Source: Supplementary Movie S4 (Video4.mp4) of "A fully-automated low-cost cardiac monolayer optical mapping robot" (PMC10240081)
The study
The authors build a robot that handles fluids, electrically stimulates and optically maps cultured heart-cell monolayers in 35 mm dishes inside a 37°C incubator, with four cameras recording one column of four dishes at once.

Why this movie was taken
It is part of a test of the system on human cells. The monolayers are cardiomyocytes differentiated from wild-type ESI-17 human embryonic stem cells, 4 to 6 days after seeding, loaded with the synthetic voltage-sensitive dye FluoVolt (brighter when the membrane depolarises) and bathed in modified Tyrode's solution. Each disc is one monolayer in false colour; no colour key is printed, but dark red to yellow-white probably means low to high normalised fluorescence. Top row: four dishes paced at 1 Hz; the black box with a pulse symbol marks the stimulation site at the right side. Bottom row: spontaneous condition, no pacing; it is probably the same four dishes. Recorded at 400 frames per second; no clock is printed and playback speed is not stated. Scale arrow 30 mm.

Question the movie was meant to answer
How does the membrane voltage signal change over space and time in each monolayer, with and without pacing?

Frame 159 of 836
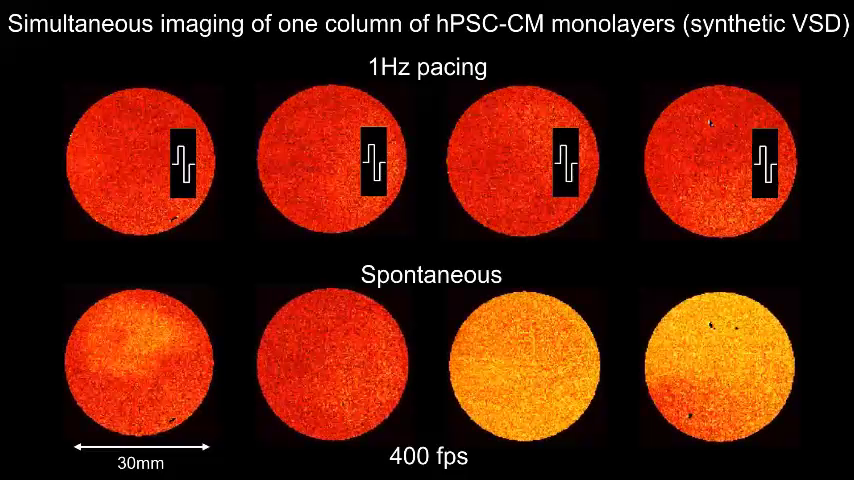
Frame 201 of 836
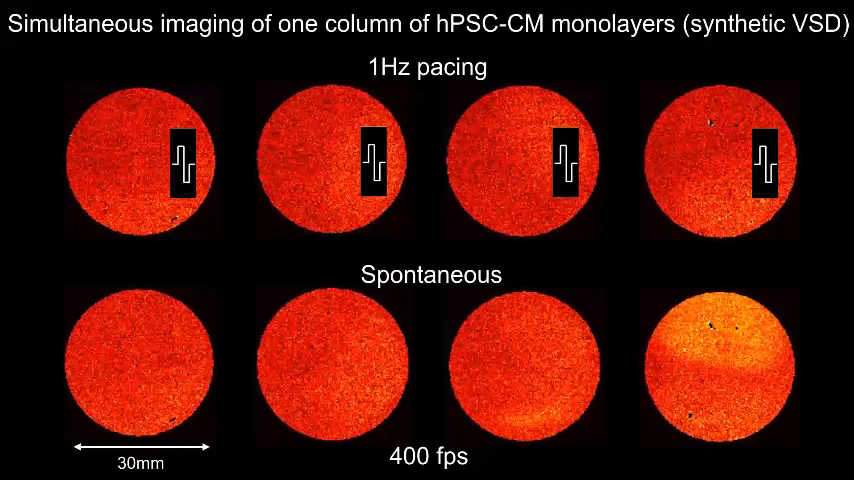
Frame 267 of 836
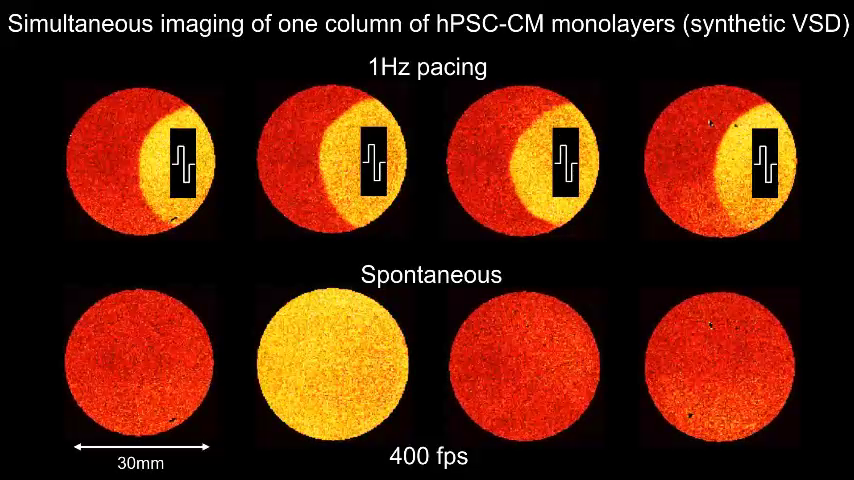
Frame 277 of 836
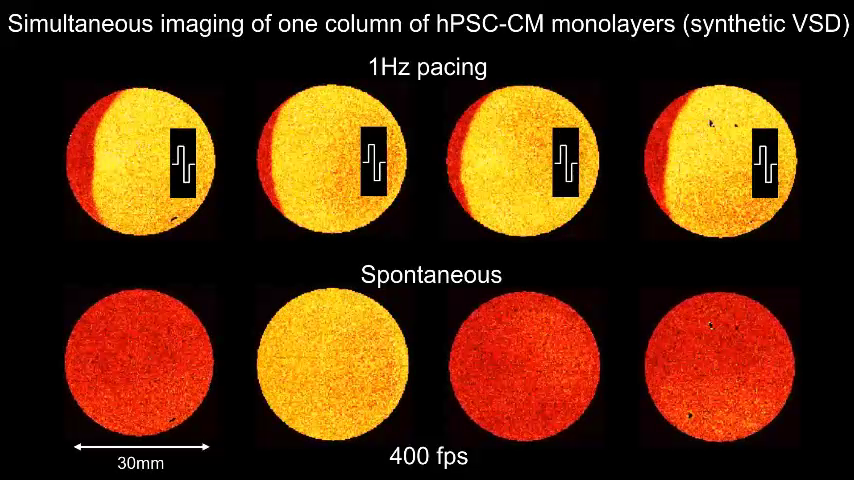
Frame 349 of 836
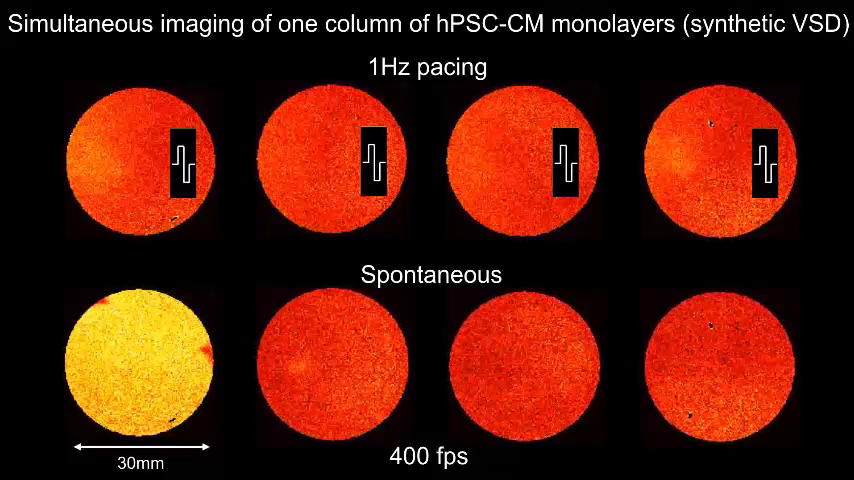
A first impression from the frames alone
A nearly straight mid-dish boundary splits one coupled sheet into long and short action potential domains on every beat. Seen: on three beats the lower half returns to low FluoVolt signal while the upper half stays in plateau. The boundary creeps at about 0.2 mm per frame, then the upper half fades largely in place. The paced fourth sheet shows no such split, even when its beat nearly coincides with the unpaced one (frames 671 to 795). Slow conduction (about 0.7 against 1.1 mm per frame) occupies the same upper region. Established: gap junctions smooth voltage differences only over short distances, and slow beating can lengthen action potentials unequally. Inference: this is a rate-dependent repolarisation domain, or a change between recordings such as temperature or light dose. A nearly straight line across a whole dish also raises the question of a physical cause such as uneven seeding, fluid or light.

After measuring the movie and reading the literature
Long-beat heart-cell zones match well-imaged areas
In four of four unpaced human heart-cell sheets, the regions that stay electrically 'on' longest are the regions where the camera signal is cleanest, so the sharp split seen in dish 4 may be produced by uneven imaging light acting on dye-loaded cells rather than by a natural tissue boundary, although the light itself was never measured.

The tests that would settle the cause cannot be run on this movie: there is no light map, recording order, dish rotation or second light level. What follows is a strong association and an inferred cause.

The split in the fourth unpaced sheet is real. On three of three beats its lower half repolarises while the upper half stays depolarised. Action potentials last 114 frames above and 77 below, conduction is slower above (0.70 against 1.02 mm per frame), and beat maps agree at r = 0.994. Swapping noise and amplitude between halves does not change the measured durations. The boundary is a transition about 6 mm wide.

It is not peculiar to this dish. Four of four unpaced sheets have repeatable duration maps, and in four of four long action potentials lie where noise relative to amplitude is low (rho -0.67 to -0.92). This survives removal of activation order and use of noise maps from the separate paced recording. Random rotation of the maps gives p = 0.0002 for the four together, although dish 1 alone is unconvincing (rank 10 of 72), and dish 4 fits dish 1's map as well as its own.

Compared with paced recordings, the bright third lengthens most in four of four dishes. The dim third is essentially unchanged only in dish 4 (2.9 frames); it lengthens by 30, 10 and 9 frames in dishes 1-3, so beating rate or another general change also contributes.

One ASAP1 disc bearing dish 1's dirt mark has a similar noise map (rho 0.91), suggesting an optical origin in that position; it also resembles paced dish 4 (0.87). ASAP1 durations vary by only about five frames, with noise relations of opposite sign in the two discs (+0.49, -0.36). Those discs beat faster and are different dishes, so this is a weak control.

The rig lights dishes obliquely at 480 nm. I judge it somewhat more likely than not that uneven light acting on FluoVolt-loaded cells made these domains. Uneven dye, cells or temperature remain possible. The chief difficulty is that paced sheets with similar noise maps show only a faint version.

The text passages, Figure 4 and Supplementary Figure S1 do not show it. Dye effects of this sign are known (PMC7322535); a similar rig found no irradiance effect on duration with other dyes (PMC9830584). What may be new is the spatial match. Rotating a dish, and halving the light, would decide.

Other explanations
Uneven dye loading, about 15%. For: gives the same noise relation. Against: the noise map recurs in an ASAP1 dish, but in only one position.
Uneven cell density or cell type, about 12%. For: sets both signal and APD. Against: paced APD almost uniform; the same single ASAP1 recurrence.
Temperature or fluid gradient between recordings, about 8%. For: cooling lengthens APD and slows conduction. Against: it would have to follow the noise map in 4 of 4 dishes with three orientations.
Slow-rate domain alone, about 8%. For: unpaced cycle 278-290 frames against 200, so a rate contribution is certain to be possible; dim thirds of dishes 1-3 do lengthen. Against: slower beating alone does not predict slower conduction in the bright thirds.
Display or noise bias, about 2%: injection control against it.
A light-by-rate interaction is counted with the main explanation. That all four unpaced waves begin at the left edge is unexplained.

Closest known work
Nearest: PMC7322535 (opened). It states that di-4-ANEPPS has been reported to prolong action potentials and slow conduction, and that FluoVolt phototoxicity at high illumination was seen in single cardiomyocytes (originals by Schaffer, Larsen and Bedut not opened). Same: sign of effect and class of cause. Left as new: a spatial APD/CV pattern aligned with a signal-quality map across four coupled human sheets.
PMC9830584 (opened): similar low-cost oblique rig on hiPSC-CM; no significant irradiance effect on APD80 (P = 0.62), some on CV. Counts against us, though other dyes and mainly red/green light; it also cites thermal APD shortening, opposite in sign.
PMC10487143 and PMC6431403 (opened): FluoVolt described as having lower phototoxicity than ANEPPS dyes; against us.
PMC9332902 (opened): organic dyes can be phototoxic in hiPSC-CM.
PMC12175672 (opened): LED intensity tuned to limit phototoxicity.
PMC10196067 (abstract only): light-made repolarisation gradients, using optogenetics.

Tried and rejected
Noise bias in APD: rejected by injection. Pure activation-order effect: rejected by partial correlation. Chance alignment of two smooth maps: rejected for the four dishes together (p = 0.0002, assuming independent rotations), not for dish 1 alone. Dish 4 as a special case: rejected. One pattern common to all dishes: rejected, dishes 3 and 4 anticorrelate at -0.47, though a left-centre hot spot recurs. Debris as proof that the rows are the same dishes: inconclusive. Dish 1's upper-half CV: not used, two waves collide there. My earlier statement that dim zones are unchanged is withdrawn except for dish 4.

